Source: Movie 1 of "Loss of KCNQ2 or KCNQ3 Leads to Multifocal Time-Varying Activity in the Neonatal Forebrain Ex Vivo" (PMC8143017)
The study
The authors cut 300 µm horizontal brain slices from mice aged P4 to P7 and use wide-field calcium imaging to compare network activity in controls, mice lacking Kcnq2 in forebrain excitatory neurons, and mice lacking Kcnq3 altogether. They also test blockers of synaptic receptors.

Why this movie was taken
It is the control example for the recordings in raised extracellular potassium (8 mM, about 20 min incubation beforehand), used to make slices more excitable. Controls for the Kcnq2 line carry Emx1-cre, the calcium sensor GCaMP5G and normal Kcnq2. Forebrain excitatory neurons express the sensor (greyscale, brighter when calcium rises); they also carry tdTomato, a Cre marker. Single panel, no labels, clock or scale bar; both hemispheres are in view. Recordings were normally 300 s at 20 frames/s, about 6 µm per pixel, at 32–34°C; the movie plays at 5× speed. The exact time span of this file is not stated, and many of its frames are repeats.

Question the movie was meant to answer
Does calcium change spontaneously in a control slice in raised potassium, and if so where, when and how far does any change extend?

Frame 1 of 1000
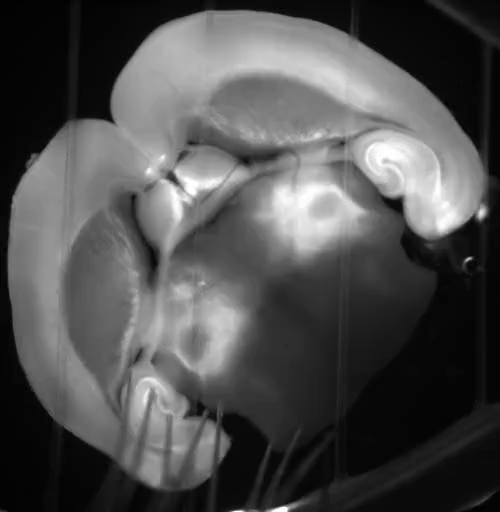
This slice keeps much of the neonatal forebrain's circuitry in one plane: a continuous cortical mantle over each hemisphere, the striatum beneath it, the septum at the midline, the coiled hippocampus at the caudal end, and the diencephalon between. Emx1-cre puts GCaMP5G in the excitatory neurons of cortex and hippocampus, so these report calcium entering as they fire. The striatum is dim because its neurons are mostly inhibitory and outside this lineage. The bright strands along its medial edge, and the bright patches around darker cores in the diencephalon, are probably labelled corticofugal axons and their terminals.

At this age, recurrent excitation is known to recruit such neurons into synchronous bursts. KCNQ2/KCNQ3 channels carry the M-current, a slow potassium current that opposes depolarization and repetitive firing. Raising potassium to 8 mM makes the potassium equilibrium potential less negative, bringing neurons closer to threshold and weakening that brake. The movie asks whether a network with normal Kcnq2 then activates spontaneously, and how far activity spreads.

For now this frame is only a reference. The hippocampal cell layers stand out sharply, but densely packed sensor-bearing cells and resting calcium could explain that; one frame cannot separate them from firing.

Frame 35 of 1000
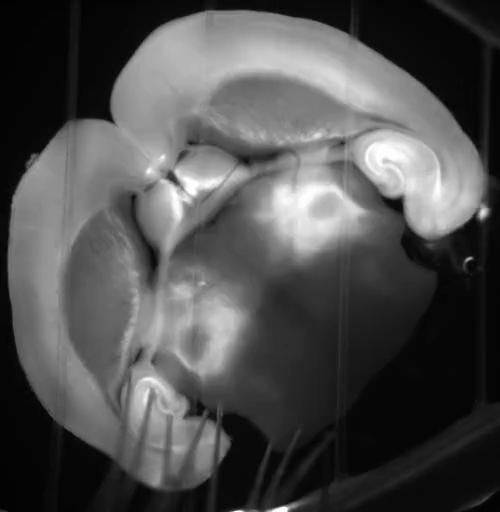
Several excitatory networks fire in this slice, not one. At the caudal pole of the hemisphere free of slice-holding threads (probably medial entorhinal or parasubicular cortex), GCaMP5G is already high at the start. The rise spreads forward along the outer mantle into caudolateral cortex (probably lateral entorhinal to perirhinal) within the first dozen or so frames. The pole then falls as firing stops and pumps and exchangers clear calcium, while the lateral cortex brightens again by the end. That order favours recruitment through local glutamatergic connections.

The hippocampus fires too. In the other hemisphere a burst lights the arched pyramidal layer, probably CA3, by frame 25; in the free hemisphere the matching arc follows and peaks near frame 29. In both, the rise starts toward the CA2 side and reaches the dentate hilus last. Such CA3 bursts resemble the giant depolarizing potentials of immature mouse hippocampus, driven by depolarizing GABA together with glutamate (PMC6255825).

The other hemisphere's caudolateral cortex is bright at frame 1 and decays, ending a bout begun earlier. Rostral neocortex stays steady, so activity is multifocal and bilateral but caudal.

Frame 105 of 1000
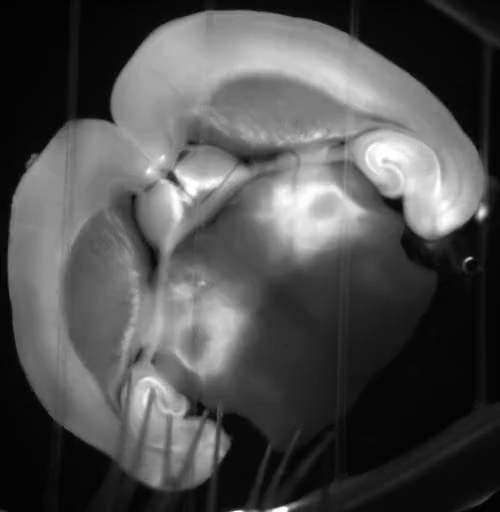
In the free hemisphere the caudal pole and the caudolateral cortex now fire in alternation. The lateral cortex peaks near frame 37, the pole at 53, the lateral cortex again at 73, and the pole rises once more from about frame 83 and is still bright. Each site tends to brighten as the other fades, so reciprocal glutamatergic excitation, followed by local fatigue from synaptic depression or slow potassium currents, probably passes activity back and forth. Two independent rhythms of similar period remain possible.

CA3 of the same hemisphere bursts again, peaking around frames 65 to 77 and reaching its hilar end last. In the other hemisphere the caudolateral cortex fires a compact bout at frame 77, CA3 bursts at 91, and the caudal pole ignites by 97 and fills much of the pole by now. The pole starting just after CA3 could mean hippocampal output helped trigger it, but an earlier CA3 burst there ignited no pole bout, so coincidence is as likely.

Both hemispheres therefore hold several sites near threshold in 8 mM potassium. Rostral neocortex shows no rise.

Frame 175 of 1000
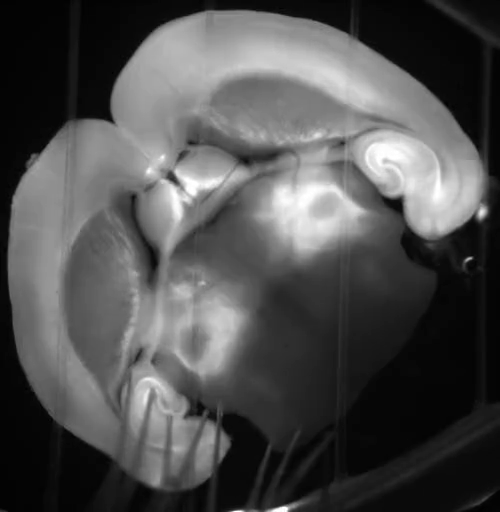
The free hemisphere keeps alternating. Its caudal pole ends its bout just after frame 111 as caudolateral cortex rises and peaks near 119. The pole then climbs in two steps, at about 145 and 157, with lateral rises near 139 and 161, and now the lateral cortex is climbing again as the pole is low. Excitatory connections probably hand activity between the two sites, each tiring before the other does.

CA3 joins on both sides. The other hemisphere's CA3 peaks near frame 133 and the free side's near 137 to 141, again ending at the hilar tip. The near coincidence could reflect commissural or shared input, but earlier bursts on the two sides did not line up, so chance is possible.

In the other hemisphere the pole bout peaks around frame 113 and has faded to near its resting level by about 150, so this is a real, slow bout lasting longer than any single CA3 burst. Persistent recurrent excitation could sustain it. Its lateral cortex stays quiet. Rostral neocortex on both sides is steady.

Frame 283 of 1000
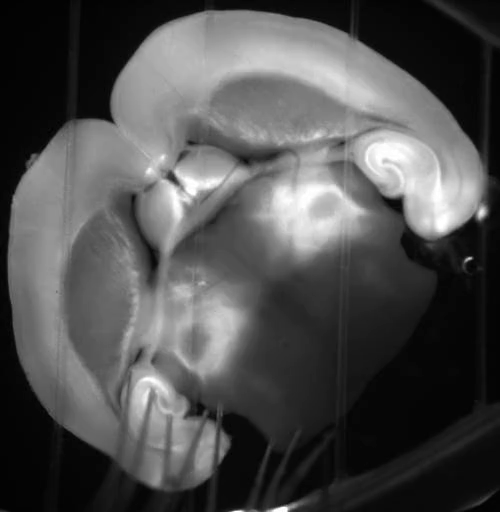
The free hemisphere completes more cycles of the same exchange: caudolateral cortex peaks near frames 177, 209, 243 and 271, and the pole near 193 and 229, then rises again from about 263. The lateral peak usually comes before the next pole peak and the pole's fall before the next lateral rise, so a back-and-forth loop describes this better than a fixed leader. Around frame 271 both sites and the subicular border are bright together, the widest recruitment so far, and the pole is still high now. Recurrent glutamatergic excitation probably drives it, with synaptic depression and slow potassium currents ending each site's turn.

CA3 of this hemisphere bursts near frames 193 and 251. These CA3 bursts keep their own timing and do not accompany every cortical cycle, so the hippocampal network probably generates them largely itself.

In the other hemisphere CA3 bursts near 209 and again at 283, and the caudal pole, quiet since its last bout, has just re-ignited. The lateral cortex there is silent. Rostral neocortex stays steady on both sides.

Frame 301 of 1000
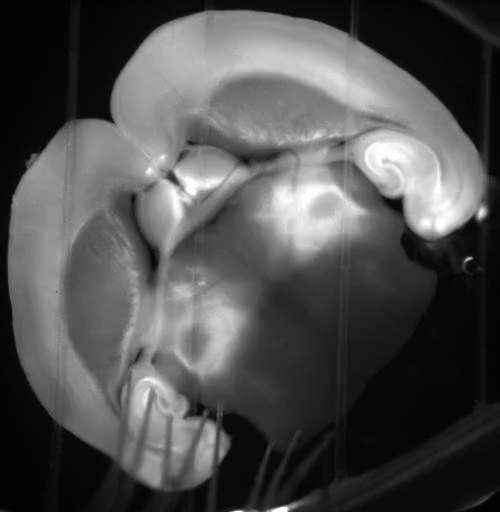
The free hemisphere's pole recruits more of its own neurons. At the start GCaMP5G is highest at the rim; the rim stays bright while a compact group on the medial side of the pole rises steeply to its peak near frame 297, and tissue toward the lateral side rises too. By the end the rim dips only slightly. The active area therefore enlarges within the pole before it begins to tire, which fits recurrent excitation drawing in neighbours; a separate medial group reaching threshold by itself would look similar. CA3 of this side bursts again, with its arc peaking at the end.

The other hemisphere is now strongly active. Its CA3 burst from the last note decays, its pole bout spreads across the pole and peaks by about frame 291, and its caudolateral cortex then fires a compact bout peaking near 299. Pole first and lateral cortex second is the order expected if the pole excites lateral cortex, but the tissue between them, partly shadowed by threads, shows no clear front.

Both caudal cortices and both CA3 regions thus fire within one short interval, while rostral neocortex stays steady.

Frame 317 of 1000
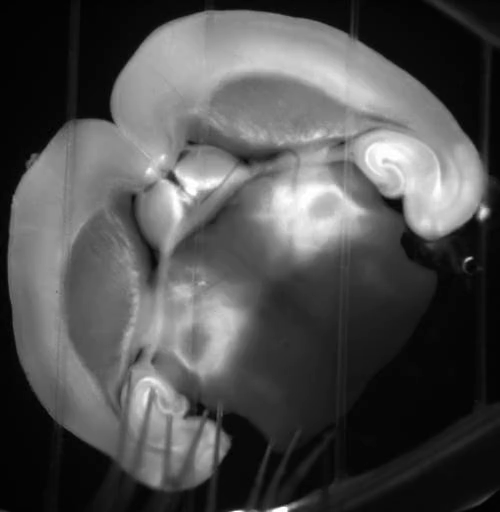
The bout in the free hemisphere now travels out of the pole into the adjoining cortex. The GCaMP5G elevation in the pole falls from frame 303 onward. Meanwhile a bright zone moves step by step along the outer mantle, lateral to the pole by 309, further forward by 313 to 315, and into caudolateral cortex (probably lateral entorhinal to perirhinal) by 317, with a fairly distinct rostral edge that compression may sharpen.

This ordered advance strengthens the case for recruitment. Neurons at the front probably excite those just ahead through local glutamatergic connections, while those behind fall quiet through synaptic depression and slow potassium currents, giving a moving band and not an ever-expanding area. Waves that cross the entorhinal cortex are known in horizontal slices from neonatal rats (PMC4476761).

CA3 of this side lets its burst decay to baseline, so the band advances without a new hippocampal burst. In the other hemisphere the lateral bout also fades, but the caudal pole stays bright, the start of a sustained active state. Rostral neocortex shows no matching rise.

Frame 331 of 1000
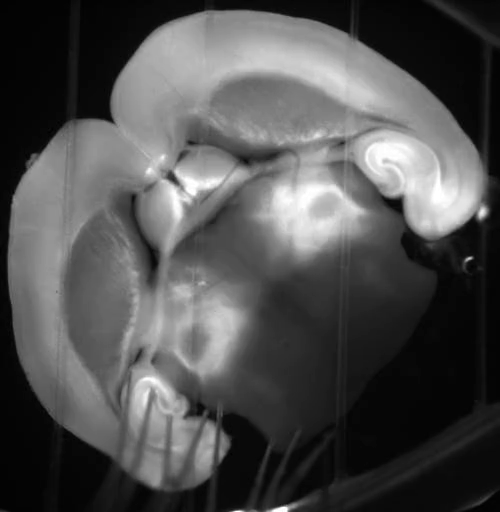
The travelling bout turns back instead of advancing into rostral neocortex. Its GCaMP5G band reaches its forward limit by frame 319 and fades there, while activity reappears nearer the pole: the caudal part of the lateral cortex rises from 325 and reaches its strongest level of this bout at 329, and the subicular border and the pole brighten with it. Neurons behind the front have probably recovered enough to be re-excited by it, although an independent local start would look alike.

Why spread stops rostrally is unknown; sparser excitatory connections, inhibition, which restrains entorhinal firing even at this age in neonatal rat slices (PMC4476761), or the M-current this control retains could contribute. A narrow strip along the CA1 side of the hippocampal layer also brightens slightly, but the CA3 arc is quiet here.

In the other hemisphere CA3 bursts near frame 329 and the caudolateral cortex fires again at 331, while the pole remains raised. The two sides are therefore active together, though nothing in the frames shows that one drives the other. Rostral neocortex stays steady.

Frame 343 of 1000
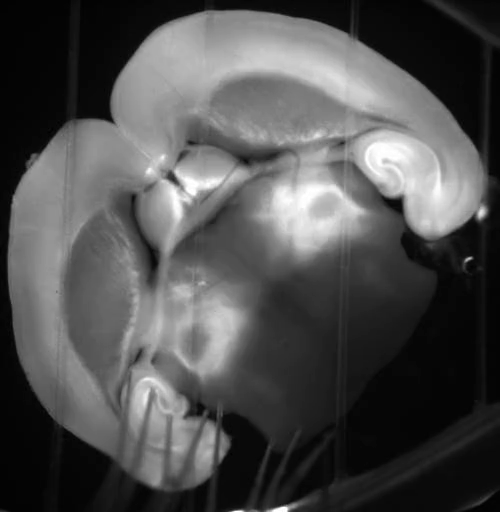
Activity in the free hemisphere moves from cortex to hippocampus. The pole completes a clear bout, peaking near frame 335 and falling to near its low level by the end. The subicular border and caudolateral cortex fade with it. CA3 then starts a burst at 339 and is at its peak now, with the hilar tip rising as early as the rest of the arc.

The order, cortex and subicular border first and CA3 about ten frames later, could mean entorhinal output triggered the burst. In neonatal rats in vivo, medial entorhinal firing precedes hippocampal sharp waves by tens of milliseconds (PMC11082381). CA3 also bursts at other moments without such a lead, so one sequence cannot settle it.

In the other hemisphere the CA3 burst and the lateral bout of the last note decay, but the caudal pole keeps its elevated GCaMP5G signal, so it remains in a long active state while the free hemisphere's cortex runs down. Calcium clearance after firing stops explains the local fades. Rostral neocortex shows no rise.

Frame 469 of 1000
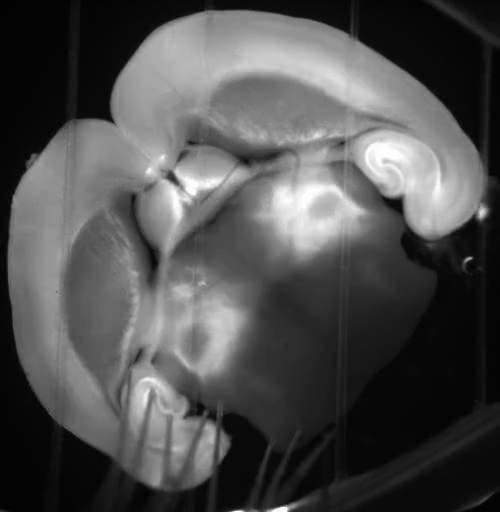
The two caudal cortices part company. In the free hemisphere the pole, subicular border and caudolateral cortex sink to a low, steady level by about frame 375 and stay there. In the other hemisphere the pole remains raised throughout and fluctuates in repeated peaks, and its caudolateral cortex fires twice, weakly around 361 to 367 and strongly near 435.

The hippocampus does not rest on either side. CA3 of the free hemisphere bursts near frames 401 and 463, even though its entorhinal neighbour is silent, and CA3 of the other hemisphere bursts near 379 and 423. Each free-side burst lights the CA3 arc and then its hilar tip, without visibly reaching the subiculum. That argues that CA3 can generate its own bursts, as immature CA3 does in isolated slices, where calcium-dependent potassium currents and GABA-B receptor currents help end each one (PMC5487389).

The cortical silence on the free side is therefore local fatigue, loss of drive or chance, not a slice-wide change in excitability. Rostral neocortex stays steady on both sides.

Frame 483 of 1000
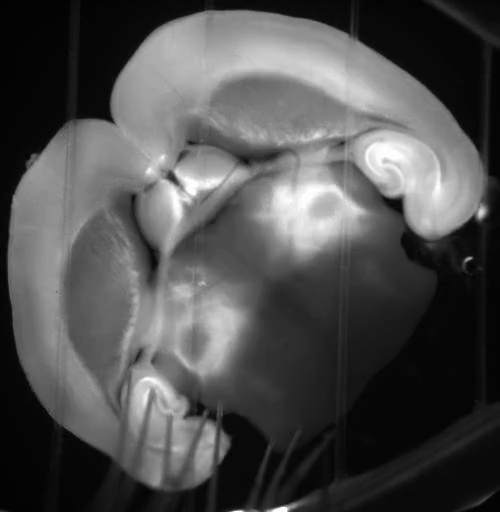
The hemisphere under the slice-holding threads carries the activity while the free hemisphere's cortex stays silent. Its CA3 arch begins a burst near frame 473, peaks around 479 and has passed the activity down to the hilar tip by now. Its caudal pole remains raised and reaches another small peak near 479. The pole and CA3 brightening together could mean one helps the other, but the pole also peaks between CA3 bursts, so its rhythm is probably partly its own. The caudolateral cortex on that side does not fire here.

In the free hemisphere the last CA3 burst finishes decaying, returning to baseline as calcium is cleared, and the pole, subicular border and caudolateral cortex show no bout. Neurons there are not short of 8 mM potassium, so a local limit, such as depressed synapses, inhibition or simply no chance coincidence of firing, must be keeping them below threshold; the frames do not choose between these. Rostral neocortex is steady.

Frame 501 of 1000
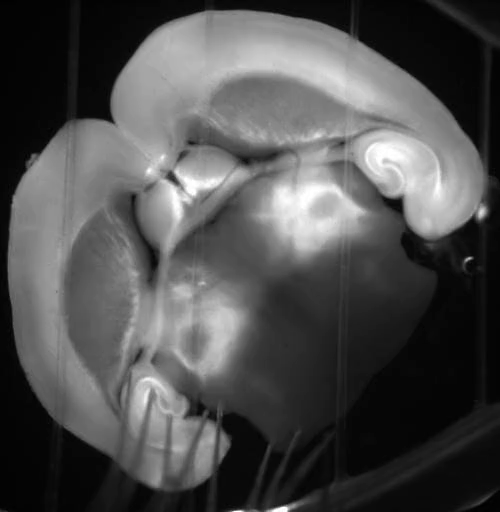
The CA3 burst in the hemisphere under the threads ends. GCaMP5G falls along its arch from near its peak at the start almost to baseline, with the hilar tip last to fade, as firing stops and calcium is cleared. The caudal pole on that side stays above its resting level but weakens slightly, so its neurons are probably still firing at a lower rate or less together. Its caudolateral cortex has not yet fired.

The free hemisphere shows no bout in any part: its pole, subicular border, caudolateral cortex and CA3 all hold steady. A late gain in fine detail appears at once across cortex, striatum and diencephalon and is a compression refresh, not calcium entry.

CA3 bursts end faster than the pole's active state does, although both sit in the same bath. Different brakes probably account for this: CA3 bursts in immature slices are cut short by calcium-dependent and GABA-B-activated potassium currents (PMC5487389), while the pole may keep itself going by recurrent excitation.

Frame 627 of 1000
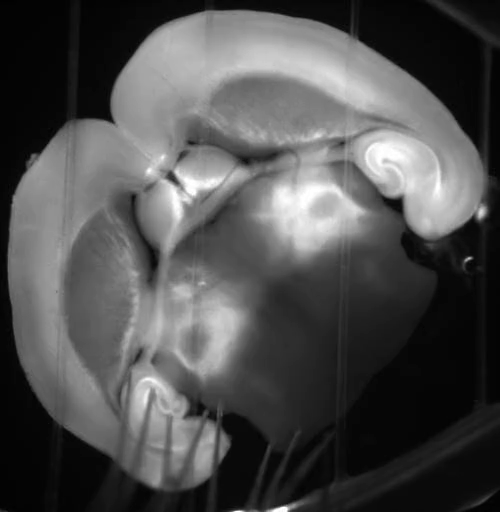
Silence is confined to the free hemisphere's cortex; everywhere else the caudal network keeps firing. In the hemisphere under the threads the caudal pole stays raised and peaks repeatedly, near frames 521, 541, 561 and 603. Its caudolateral cortex fires bouts near 507 and 613, and its CA3 bursts near 527, 575 and 617. CA3 of the free hemisphere bursts once, near 567, long after its previous burst, so its interval has lengthened to roughly 100 frames from about 40 to 65 before. The free pole, subicular border and caudolateral cortex show no bout at all.

The slower CA3 rhythm beside a silent entorhinal cortex fits a loss of excitatory drive from it, though CA3 had already burst twice at its usual pace in that silence. The M-current alone cannot explain so long a cortical rest, because it deactivates soon after repolarization; lasting synaptic depression, sodium-pump hyperpolarization or chance fit better.

The two hemispheres thus run different states in the same bath, with rostral neocortex quiet in both.

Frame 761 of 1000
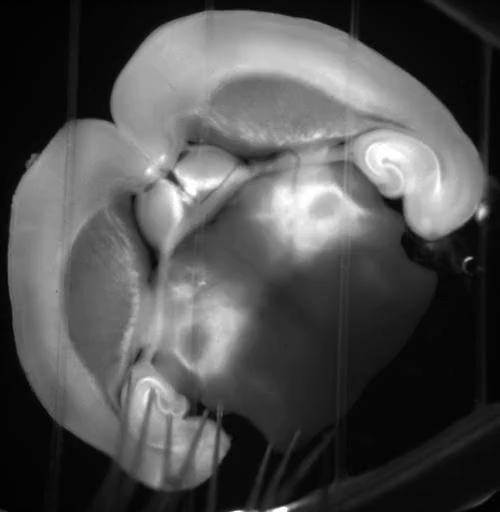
The caudal pole under the threads gives its strongest bouts while the free hemisphere's cortex stays silent. Different parts of that pole take turns: its medial edge peaks near frame 643, its outer part near 665, and renewed bouts follow near 717 and 751. Active clusters within one recurrently connected region are probably tiring and re-recruiting one another. By the end the bouts are fading, though the pole is still above its resting level.

The rest of that hemisphere fires too: CA3 bursts near 661 and 725, and the caudolateral cortex produces a bout near 701, between them. The lack of a fixed order among these three suggests that each can reach threshold alone.

CA3 of the free hemisphere bursts once, near 677, its arc leading its hilar tip, and nothing follows in its subiculum, pole or caudolateral cortex. A CA3 burst is thus not enough to start the silent cortex, perhaps because little CA3 output reaches it through CA1 and subiculum in this slice. Rostral neocortex remains steady.

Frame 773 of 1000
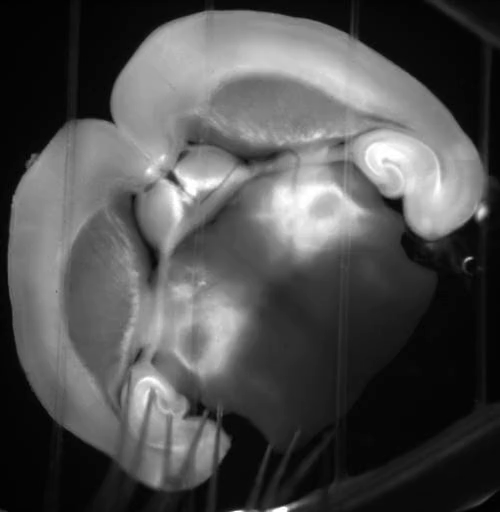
Excitatory neurons in the free hemisphere's caudolateral cortex (probably lateral entorhinal to perirhinal) break a long silence. GCaMP5G is flat there until the very end, when a compact patch brightens at the outer mantle, well rostral to the caudal pole. The pole and subicular border show no rise, so this bout starts laterally. Its straight edges are probably compression, leaving its exact extent uncertain.

The hippocampus acts at the same time. CA3 under the threads starts a burst near frame 767 to 769, and CA3 of the free hemisphere begins to rise in the same sampled frame as the lateral patch. CA3 on the opposite side leads by a few frames, which might mean a shared or commissural trigger, but earlier bursts on that side started nothing here, so chance cannot be dismissed.

The caudal pole under the threads continues to wind down. Starting from the lateral cortex shows that the pole is not the only site able to ignite. Rostral neocortex stays steady.

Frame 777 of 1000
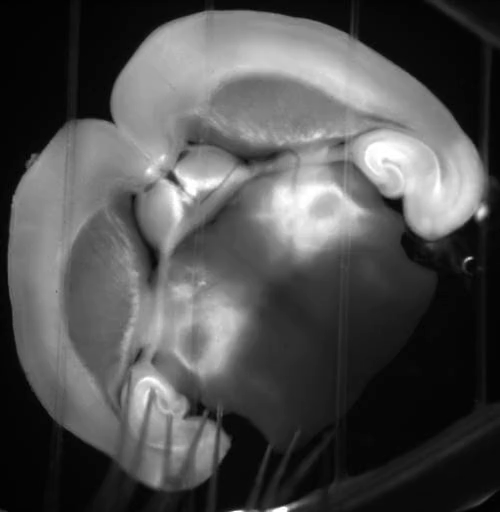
The lateral bout becomes a wave running back to the pole. The GCaMP5G patch fills the caudolateral cortex by frame 775, and by 777 the bright zone runs along the mantle without a gap as far as the caudal pole, whose rim is now rising. The rise lies in bands parallel to the surface, bright on either side of a darker strip; these probably mark cell-rich superficial and deep layers, as in entorhinal cortex, so many layers fire nearly together.

This speed and continuity favour recruitment through local glutamatergic connections over slow drift of potassium. The direction, lateral cortex toward pole, is the reverse of the wave that earlier left the pole. The rostral edge hardly advances and lies where earlier bouts stopped, which suggests a repeatable limit on excitability or connectivity.

CA3 of the same hemisphere rises along its arc with the wave, though it began in the same sampled frame as the first patch, so who led is unknown. CA3 under the threads is at the peak of its burst. Rostral neocortex remains steady.

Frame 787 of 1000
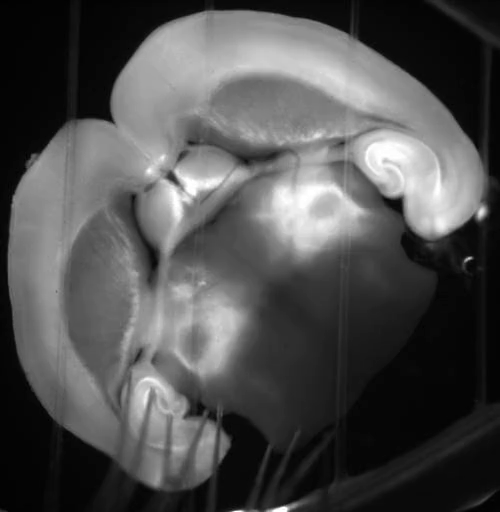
The wave hands activity to the pole. Caudolateral cortex passes its peak before this interval begins and fades, sooner at its rostral end, while the rim of the caudal pole climbs through the interval and is still rising. The subicular border brightens with the pole. Together with the unbroken bright zone that ran from lateral cortex to pole, this order supports lateral neurons driving the pole. The two regions probably excite each other, so that whichever reaches threshold first recruits the other.

CA3 of this hemisphere joins, its arc peaking near frame 779 and its hilar tip near 783, then decaying. It is one of its strongest bursts, so extra entorhinal drive may add to what CA3 generates itself.

Under the threads, CA3 ends its burst and the long-lasting pole activity keeps shrinking toward rest, so the strongly active hemisphere has now switched. The fades fit calcium clearance as firing falls, probably helped by synaptic depression and slow potassium currents. The rostral edge in the free hemisphere still does not advance, and rostral neocortex shows no rise.

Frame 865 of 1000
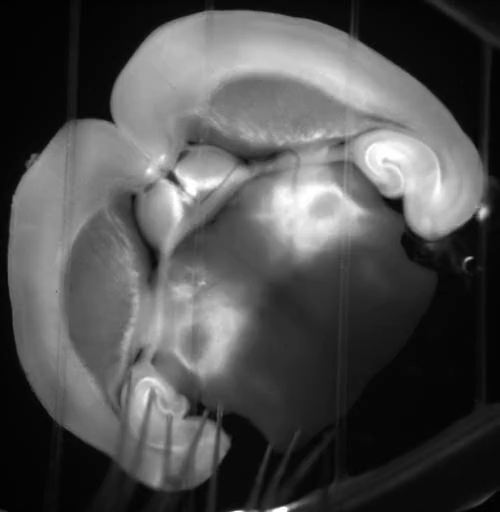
The bout passes back from the pole to the lateral cortex and then ends. The pole peaks near frame 795 and drops. Caudolateral cortex, which had faded, brightens again near 805 as the pole falls, and its rostral part gives one more, weaker rise near 823 before the region fades by about 850. Each lateral return is smaller than the first, as expected if synapses remain depressed and drive too little for another cycle. Two-way excitation between the sites explains the exchange best, though separate local rhythms are not excluded.

After the cortex has quietened, CA3 of the same hemisphere bursts alone, near frames 849 to 853, reaching its hilar tip and leaving the pole and lateral cortex unmoved. Hippocampal output again fails to restart them.

Under the threads, pole activity returns fully to rest by about frame 800 to 825, and neither CA3 nor lateral cortex fires, the longest pause that CA3 has shown there. The rostral limit again lies near its earlier position, and rostral neocortex stays steady.

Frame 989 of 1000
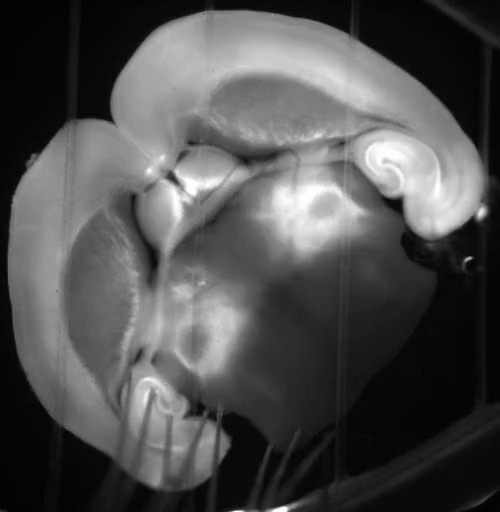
The free hemisphere's cortex rests and then ignites from the caudal pole. GCaMP5G is flat in pole and lateral cortex until a compact patch appears at the pole near frame 983. It fills the pole by 985, extends toward the lateral side by 987, and by 989 occupies the caudolateral cortex up to the earlier rostral limit. The previous bout began in lateral cortex; this one began at the pole, so either site can lead, as mutual excitation would allow.

The hippocampus fires during the cortical rest. CA3 on the free side bursts near frames 905 and 961, and CA3 under the threads near 901 and 961, close together each time. Two near coincidences hint at coupling, but many earlier bursts were unmatched. The caudolateral cortex under the threads also fires near 903, straight after CA3, and near 941 without it. Its pole stays at rest.

This cortical rest is less than a third as long as the earlier one, so the timing is irregular. Recovery of synapses followed by a chance coincidence of firing probably sets it. Rostral neocortex stays steady.

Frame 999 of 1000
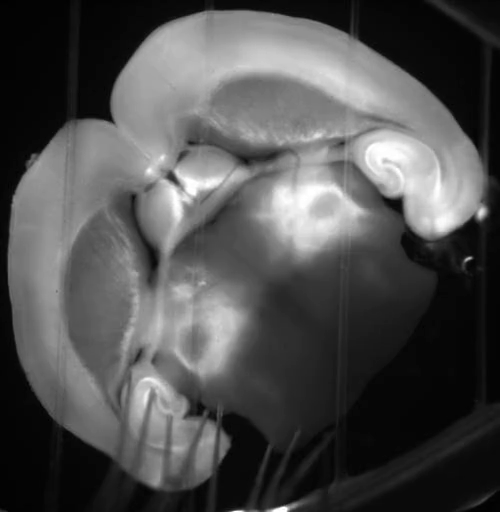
The bout that began at the pole peaks in the caudolateral cortex and then shifts its weight back. Lateral GCaMP5G, with its layered bands, peaks near frame 991 at the usual rostral edge and dims, while the pole, active before it, keeps building to the end. Lateral output probably feeds back to drive the pole harder as lateral synapses depress; the pole building up alone would look similar.

CA3 of the same hemisphere joins from about frame 993, with its hilar tip brightening early and strongly, several frames after the cortex. That delay would suit excitation from entorhinal cortex, but CA3's own rhythm could also have come due. Under the threads, CA3, pole and lateral cortex are all quiet, so this bout does not recruit the opposite hemisphere.

The recording ends mid-bout, so its final reach is unknown. Across the movie this control tissue in 8 mM potassium fires spontaneously at several caudal sites in both hemispheres, in entorhinal-type cortex and in CA3, while rostral neocortex never shows a bout.

